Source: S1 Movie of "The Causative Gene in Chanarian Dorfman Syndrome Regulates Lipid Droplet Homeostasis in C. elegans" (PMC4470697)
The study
The authors work with C. elegans that form dauer larvae (a non-feeding, stress-resistant stage) and test what the protein CGI-58, a partner of the fat-splitting enzyme ATGL-1, does to stored fat, in animals with and without the energy-sensing kinase AMPK.

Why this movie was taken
It is the control of a set of four movies, one per genotype. The animal is a daf-2(e1370) larva with normal CGI-58 and AMPK, filmed 32 hours after a shift to 25°C to induce dauer formation. Lipid droplets are labelled with the red fluorescent fatty acid C1-BODIPY-C12, fed from the L1 stage, and shown here in grey (bright = labelled lipid). The larva was paralysed with levamisole on an agarose pad and imaged live by spinning disk confocal, 63x oil objective, for 15 min. Single panel; no clock or scale bar visible in the frames supplied; the frame interval is not stated, and the tissue filmed is not named.

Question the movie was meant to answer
How do individual lipid droplets in a living control larva behave over 15 minutes, in position, shape, size and contact with each other?

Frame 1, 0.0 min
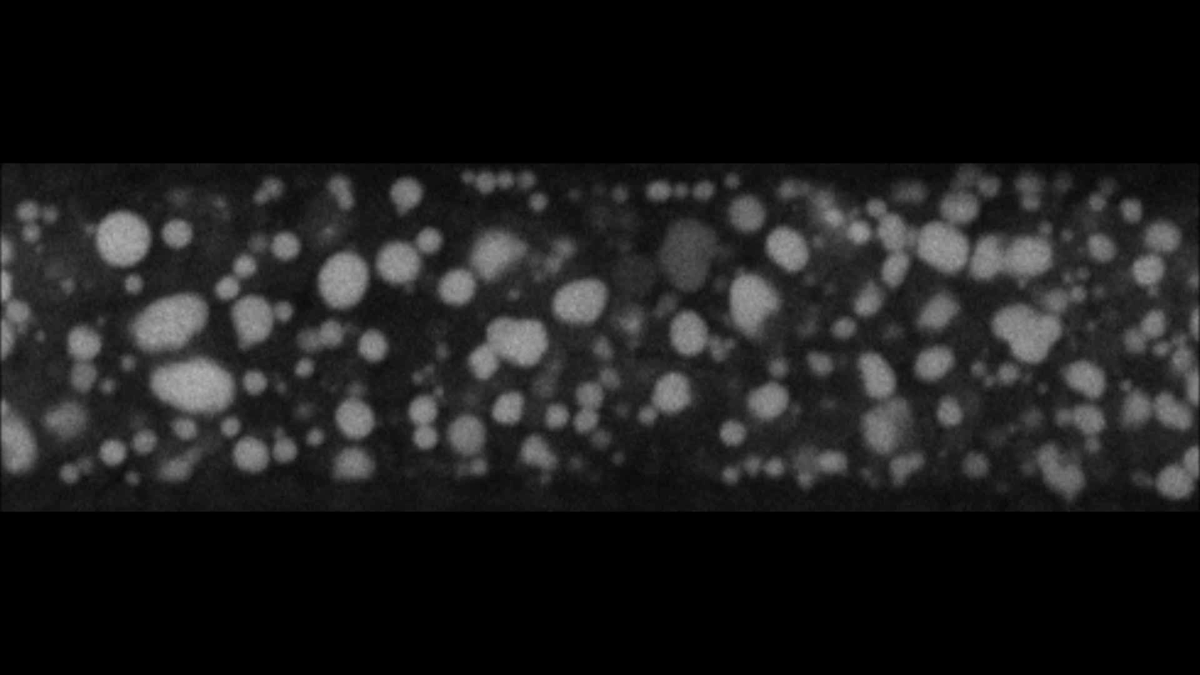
The larva is storing the fat it must live on without feeding. In daf-2(e1370) animals, 25°C weakens insulin/IGF receptor signalling and drives dauer formation, and worms keep most of their triglyceride in the intestine and hypodermis. The broad field is probably intestine, with the rows of small droplets along both edges perhaps in hypodermis or peripheral cytoplasm. Each droplet is a neutral-lipid core inside a phospholipid and protein monolayer, where lipases act. From other work, ATGL-1 starts triglyceride breakdown, mammalian CGI-58 activates ATGL, and AMPK restrains ATGL-1 in dauers so that reserves last. With both CGI-58 and AMPK normal, this control asks whether droplets move, touch, merge, split or change size over 15 minutes.

At the start the larva is well stocked, its C1-BODIPY-C12-labelled fat divided among many droplets, from tiny ones to a few several times wider. Many are round, as surface tension favours, but some large ones are oval, tapered or lobed, and others sit in contact as pairs or clusters. These could be droplets pressed by neighbours, adhering, fusing or dividing; one optical section cannot tell. One large, dim body may hold less labelled lipid or lie partly out of focus.

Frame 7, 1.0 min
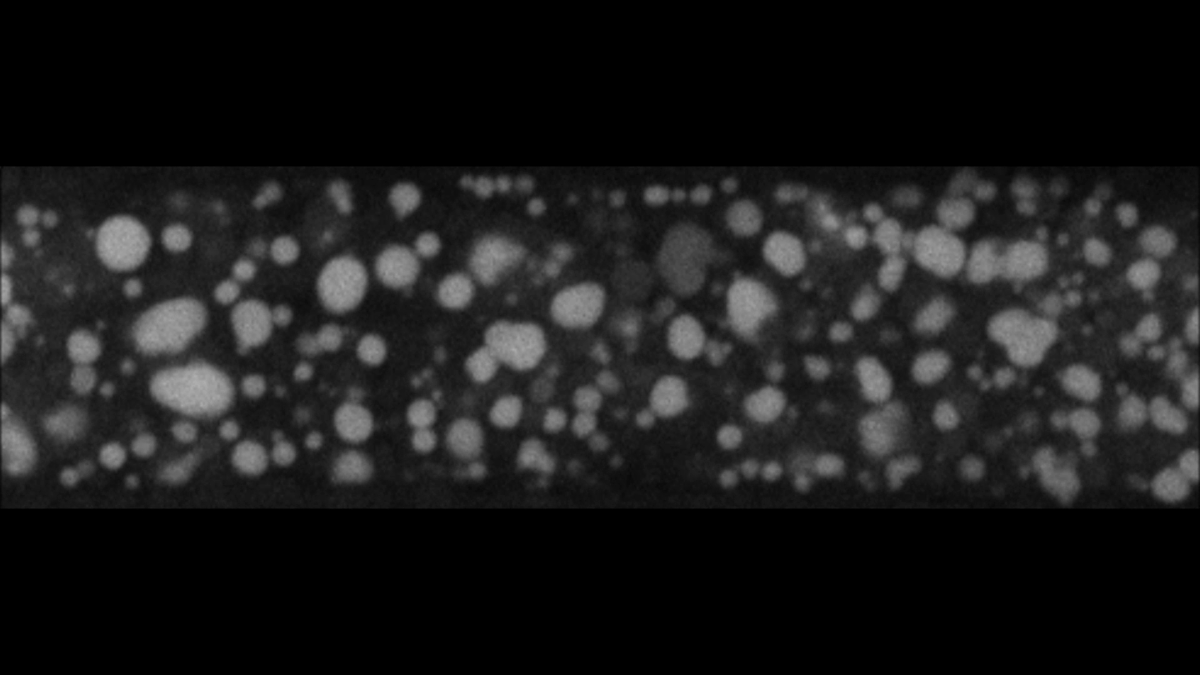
Over this first minute the larva's fat store holds steady: the same droplets keep their neighbours and sizes, with no clear fusion, splitting or loss. By the next image, taken about a minute later, nearly all of them have shifted together by about a tenth of the widest round droplet's diameter, so the body or its mount probably moved slightly. Their spacing also shrinks by about 0.4% equally along and across the body, which is more likely image scaling than tissue strain. No droplet clearly travels on its own, giving no sign of long-range motor-driven transport.

The lobed droplet and the touching pairs and chains keep their outlines and contacts. They could be separate droplets adhering, pressed together or overlapping in depth. An arrested or slow fusion is also possible, because in companion films of larvae lacking CGI-58 some merging pairs stay peanut-shaped for at least three minutes. Slow lipid transfer through a narrow contact, known from mammalian fat cells (PMC9989828), remains possible too. Any lipolysis is too slow or too small to shrink droplets visibly in one minute.

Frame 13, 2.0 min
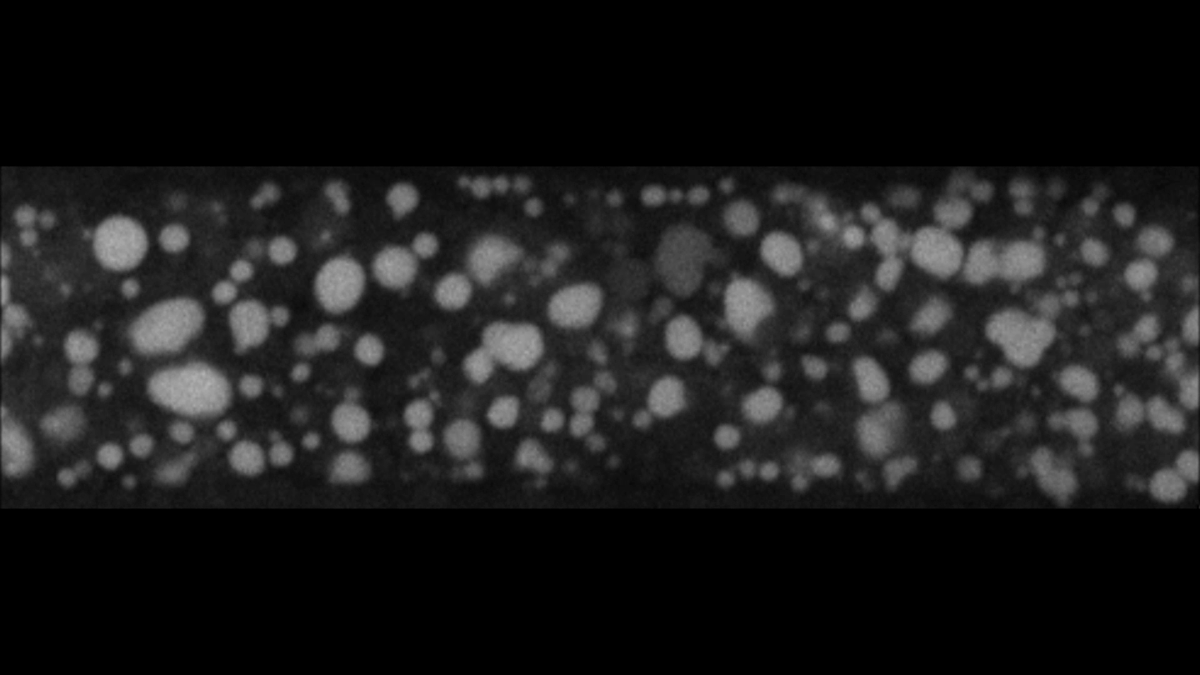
The larva's fat store again holds steady. Nearly all droplets shift slightly along the body together between the two images, keeping their spacing, so the animal or its mount probably moved rather than the droplets within cells. Levamisole paralyses body muscle but should not directly block motor transport inside cells, yet even the small droplets, which should diffuse most easily, keep their places among their neighbours. They are probably confined by crowded cytoplasm and other organelles, or tethered to them.

The two large oval droplets stay oval, about 1.6 times longer than wide, although surface tension should pull a free droplet toward a sphere. Something is probably squeezing them steadily, perhaps organelles or unlabelled structures, or droplets outside this plane; an earlier merger that is rounding slowly is also possible. In one touching pair, the brighter and dimmer partners keep their difference, which argues against open mixing of their labelled lipid, though a difference in depth could also explain it. No fusion, splitting or clear shrinkage is visible.

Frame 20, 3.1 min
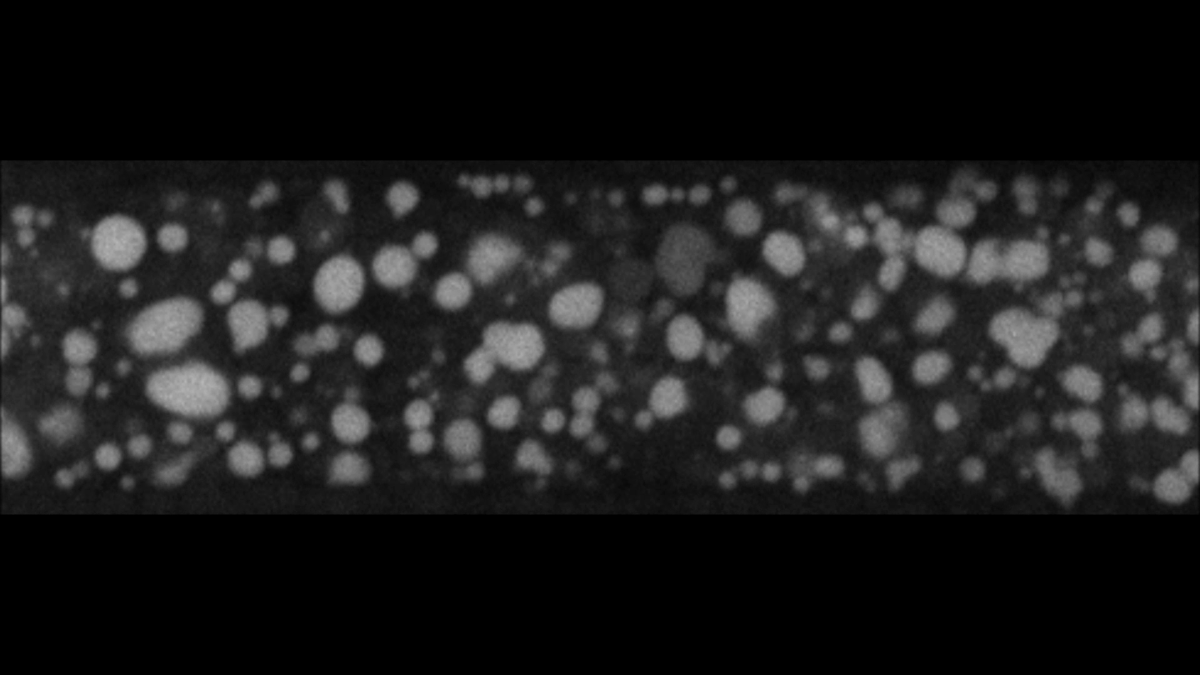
The larva's fat store stays intact, and nothing shows that the tissue holding it deforms. Droplets toward one end move a little outward, those toward the other move a little the opposite way, and those midway hardly move. The rows of small droplets along the two edges also move apart, and the spacing grows by the same 0.6% across the body as along it. A body of nearly constant volume that lengthened should narrow, unless it also thinned, so this equal enlargement is more likely image scaling than stretched tissue.

Once it is allowed for, droplets keep their places among their neighbours. The three-lobed group keeps its lobes and the touching pairs stay together, but with no real strain on them this does not test how firmly they adhere. Near the lobed group, a small droplet looks more distinct from its larger neighbour, but a slight focus change could explain this, so it is not clear evidence of separation. No droplet visibly fuses, divides or shrinks.

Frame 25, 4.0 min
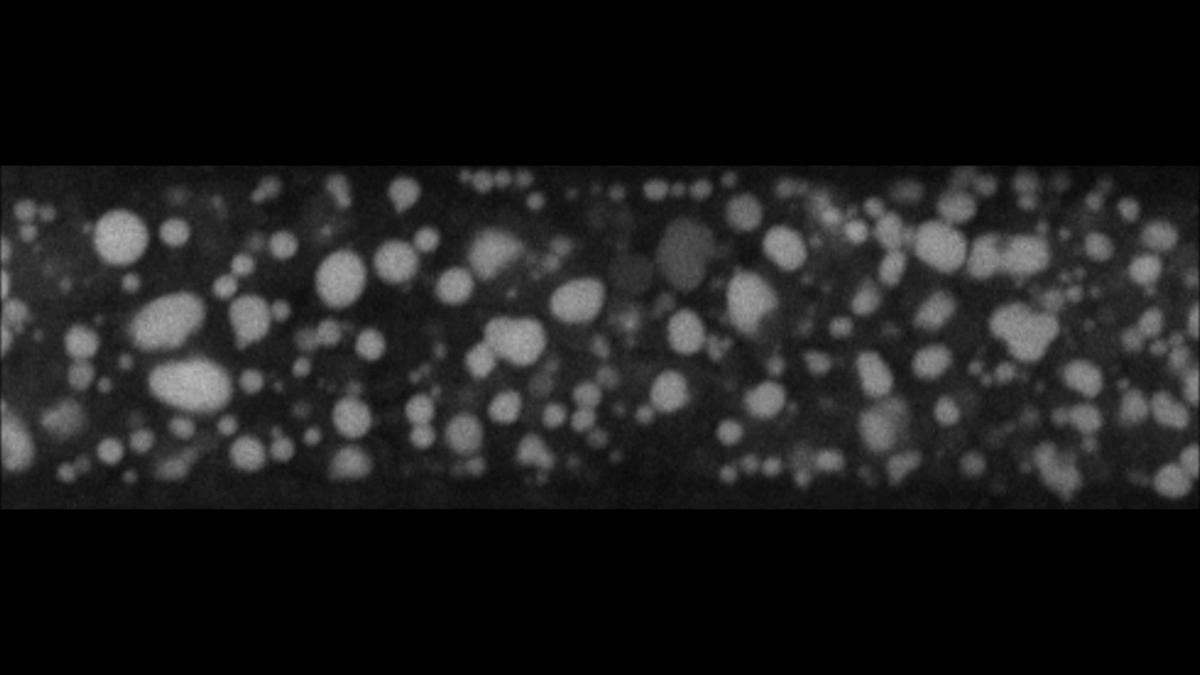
The larva's fat store still shows no clear remodelling, now over four minutes. Nearly all droplets shift together across the body, by about a tenth of the widest round droplet's diameter, while keeping their neighbours, so the animal or its mount probably moved. Droplets at one end also edge back toward the middle, but spacing shrinks by the same 0.2% along and across the body, so image scaling explains this better than muscle contraction.

The tapered droplet beside the two large ovals keeps its narrow tip, which is if anything slightly brighter. A freely pulled-out tip should retract under surface tension, so this is more likely a small adherent or partly overlapping droplet, or a shape held by surrounding structures; incomplete fusion cannot be excluded. The pair of small droplets next to it stays together without merging. The double-lobed cluster midway keeps its outline, including the notch beside its smaller neighbour, giving no sign of fusion progressing.

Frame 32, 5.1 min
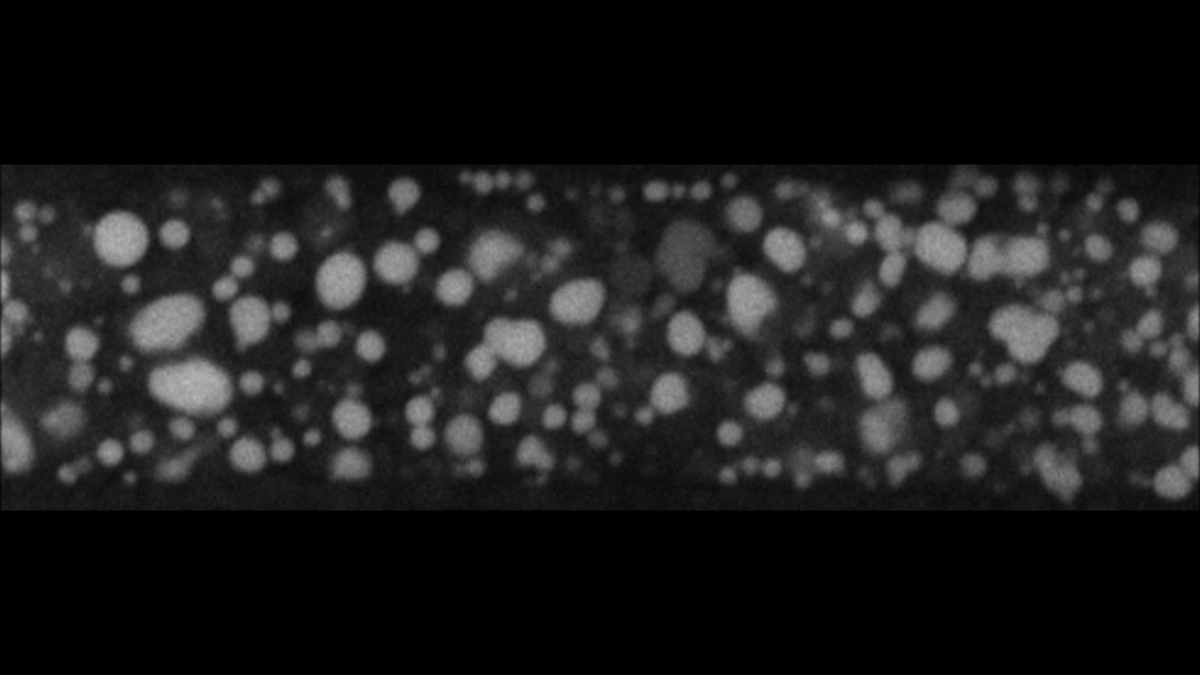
The larva's fat store again shows no clear remodelling, with droplets keeping their neighbours apart from a very slight shared shift across the body. The widest round droplet has kept its diameter to within about 1% since the start. That does not mean lipolysis is off. Losing a tenth of its fat would narrow a round droplet by only about 3%, so the slow use expected of a non-feeding larva could easily escape notice over five minutes.

The small droplets beside much larger ones also persist, giving no sign of quick lipid transfer from small to large. The tapered droplet's tip dims back slightly but still projects; a slight focus change is likely, with adhesion, overlap or a stalled fusion still possible. Both dim bodies mid-field persist without fading beyond the image noise, so neither looks as if it is being consumed or leaving focus.

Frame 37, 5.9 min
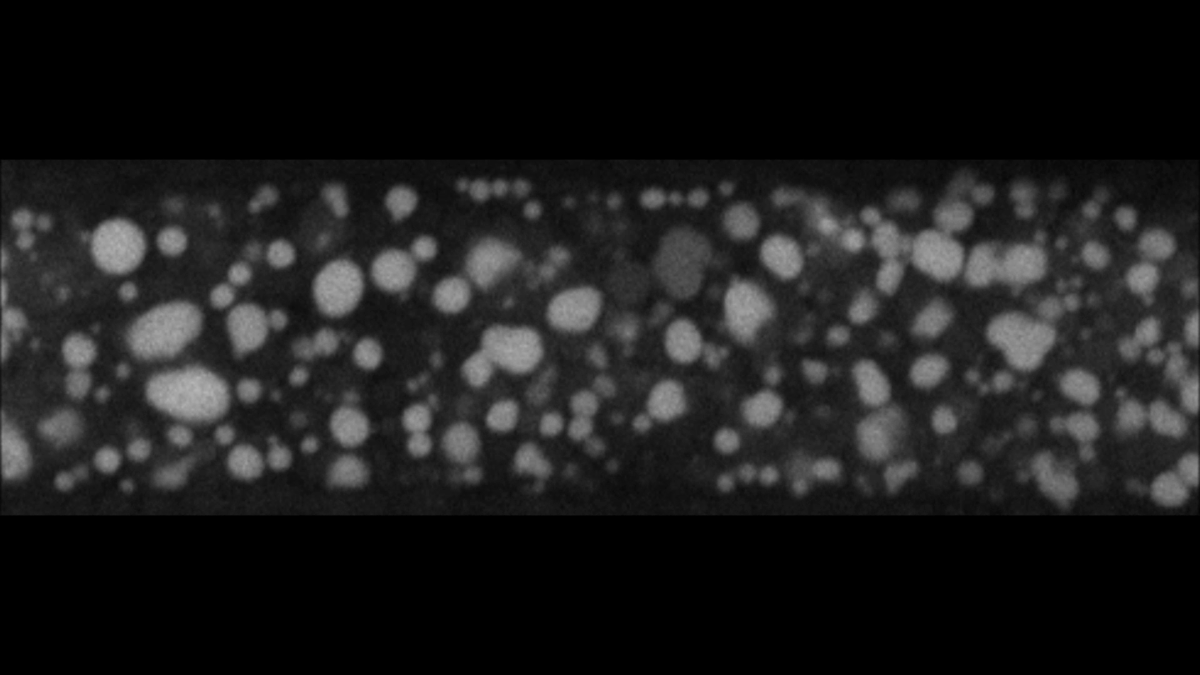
The larva's fat store passes the six-minute mark without clear remodelling. Nearly all the droplets shift across the body together, by about a seventh of the widest round droplet's diameter and farther than in the previous interval, while keeping their neighbours and sizes. The animal or its mount probably moved, although frame alignment could contribute.

Near the two persistent ovals, an equally well-focused large droplet stays almost perfectly round. Whatever deforms the ovals therefore acts locally, as crowding by organelles or unseen droplets would, rather than as a stretch of the whole tissue or image. The tapered droplet still keeps its tip, and the pair of small droplets beside it stays close but unmerged. Each monolayer coat is probably keeping neighbouring lipid cores apart, though the coat itself is unlabelled.

The smaller dim body remains as visible as before, which argues against rapid consumption. No droplet visibly fuses, divides or shrinks.

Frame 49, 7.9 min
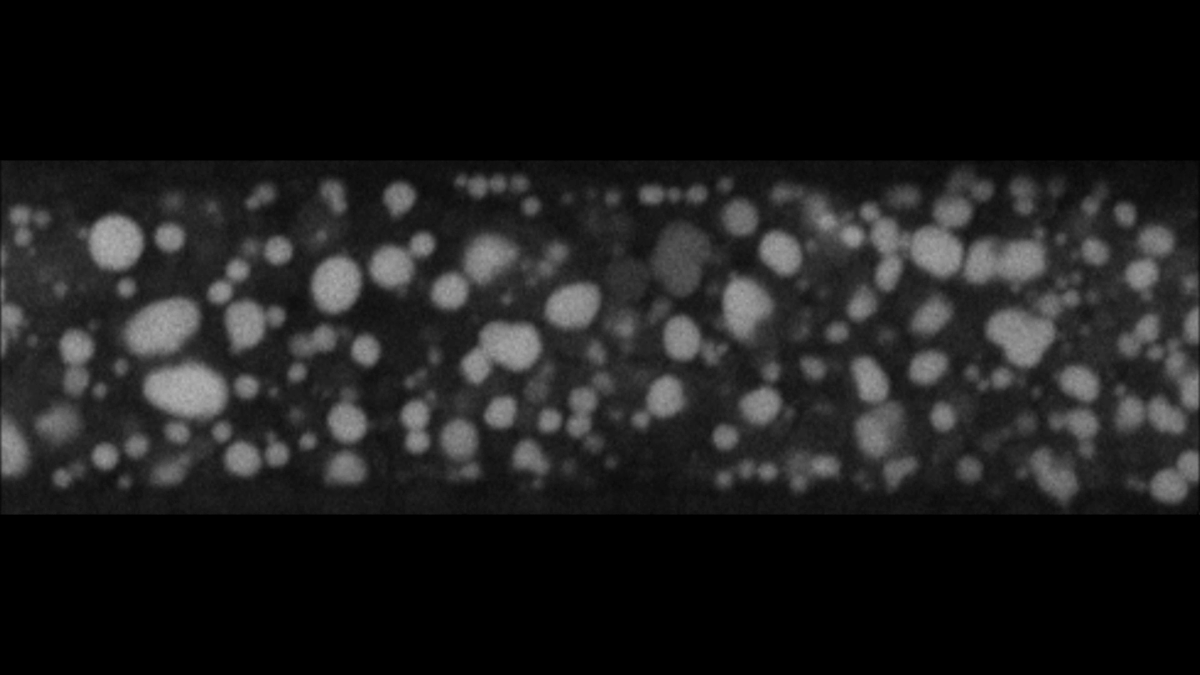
The larva's fat store stays unremodelled to nearly eight minutes, with its small droplets as firmly held as its large ones. Even the faint, tiny droplets in the sparse gap between large ones keep their arrangement, apart from a small movement shared by nearly all the fat, mostly across the body and larger in the second of these two one-minute steps. In water, a droplet about a micrometre wide would diffuse some ten micrometres in two minutes, so the dark gap is probably not fluid-filled space but cytoplasm packed with unlabelled organelles and cytoskeleton. The shared movement again suggests motion of the animal or mount, or frame alignment.

A small droplet beside the double-lobed one midway keeps the notch between them, so this contact shows no sign of progressing to fusion. The smaller dim body persists without a clear change in brightness, giving no sign of consumption. No droplet visibly splits or shrinks, although slow lipolysis could still go unnoticed.

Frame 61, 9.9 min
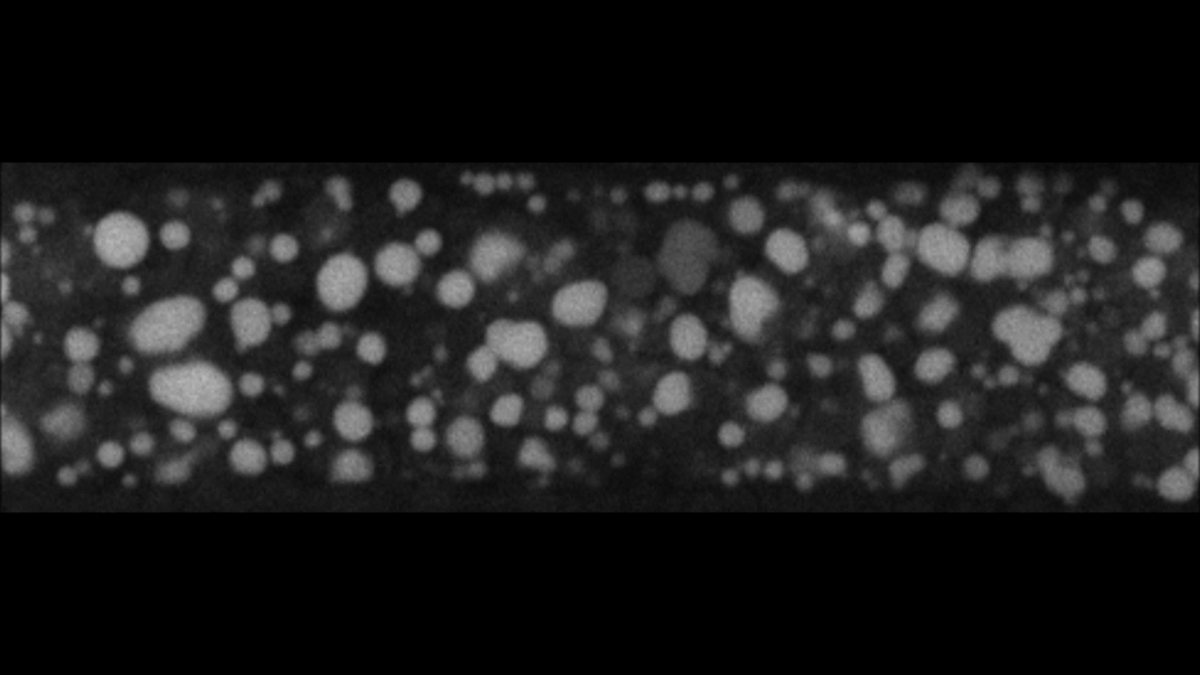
The larva's fat store nears ten minutes without fusion or loss. Nearly all the droplets drift together over two one-minute steps, mostly along the body. The rows of small droplets at both edges move with those in the interior. Even if the edge and interior fat lie in different tissues, no sliding between them is evident, so the whole animal or its mount probably moved, or frame alignment shifted.

Two large droplets bordering the sparse mid-field gap, one of them the dented droplet, lengthen slightly, their length-to-width ratios rising by about 3-4%, while the large ovals hold theirs. This could be slow local squeezing or a small change in the depth sampled. Several medium-sized droplets keep long axes pointing in different directions. Stretch or compression of the whole body should favour one direction, so this strengthens the case for local squeezing, although overlap in depth could contribute.

Nearby, a round droplet and its oval neighbour keep the waist between them, so their contact is stable without visible coalescence. The tapered droplet also keeps its tip. Slow lipolysis remains possible.

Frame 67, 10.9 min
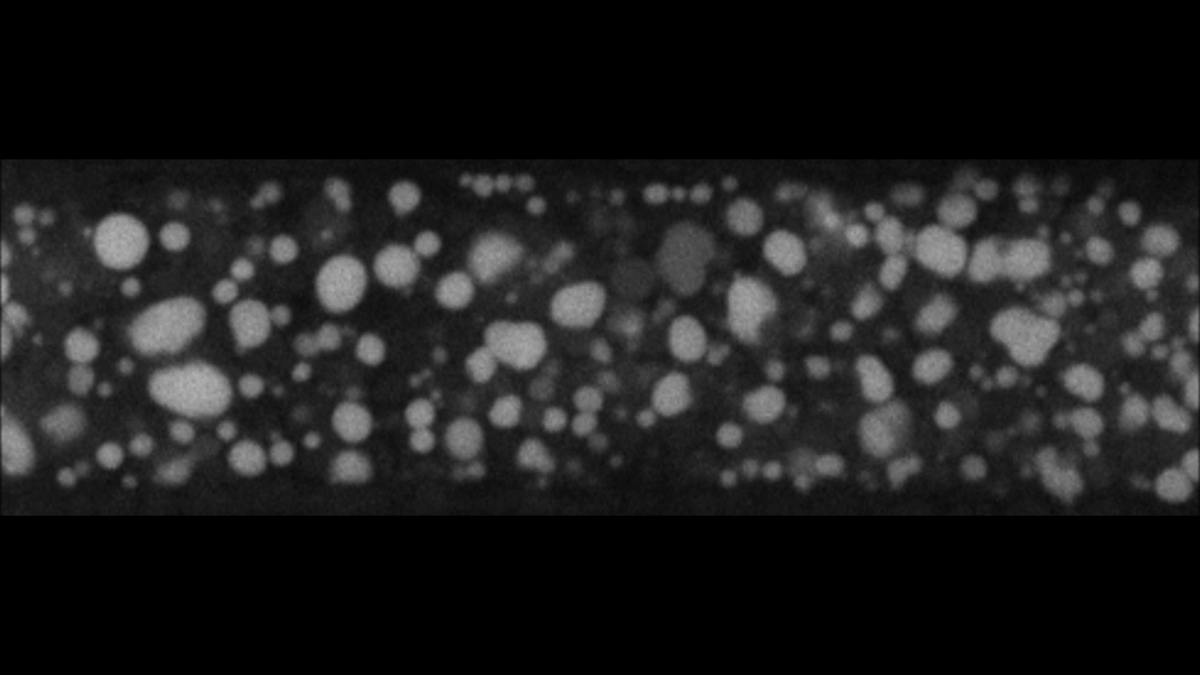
The larva's fat store stays largely unremodelled to nearly eleven minutes. Droplets toward one end move inward, those midway move less, and those at the other end barely move lengthwise; all also shift slightly across the body. The spacing shrinks by the same quarter of a percent along and across the body, so image scaling explains this better than a larva shortening by muscle contraction.

The dented droplet beside the sparse mid-field gap lengthens a little further, its length-to-width ratio rising by about 4%, and its neighbour across the gap stays slightly more oval than before. Both keep their area almost unchanged, as slow local squeezing or a small shift in the depth sampled would allow; neither has merged with anything visible.

The three-lobed group keeps its roughly triangular outline, its notches no shallower than the image noise allows. The adjoining pair keeps the dent between its partners, giving no sign that contacts are merging generally. No droplet clearly fuses, divides or shrinks.

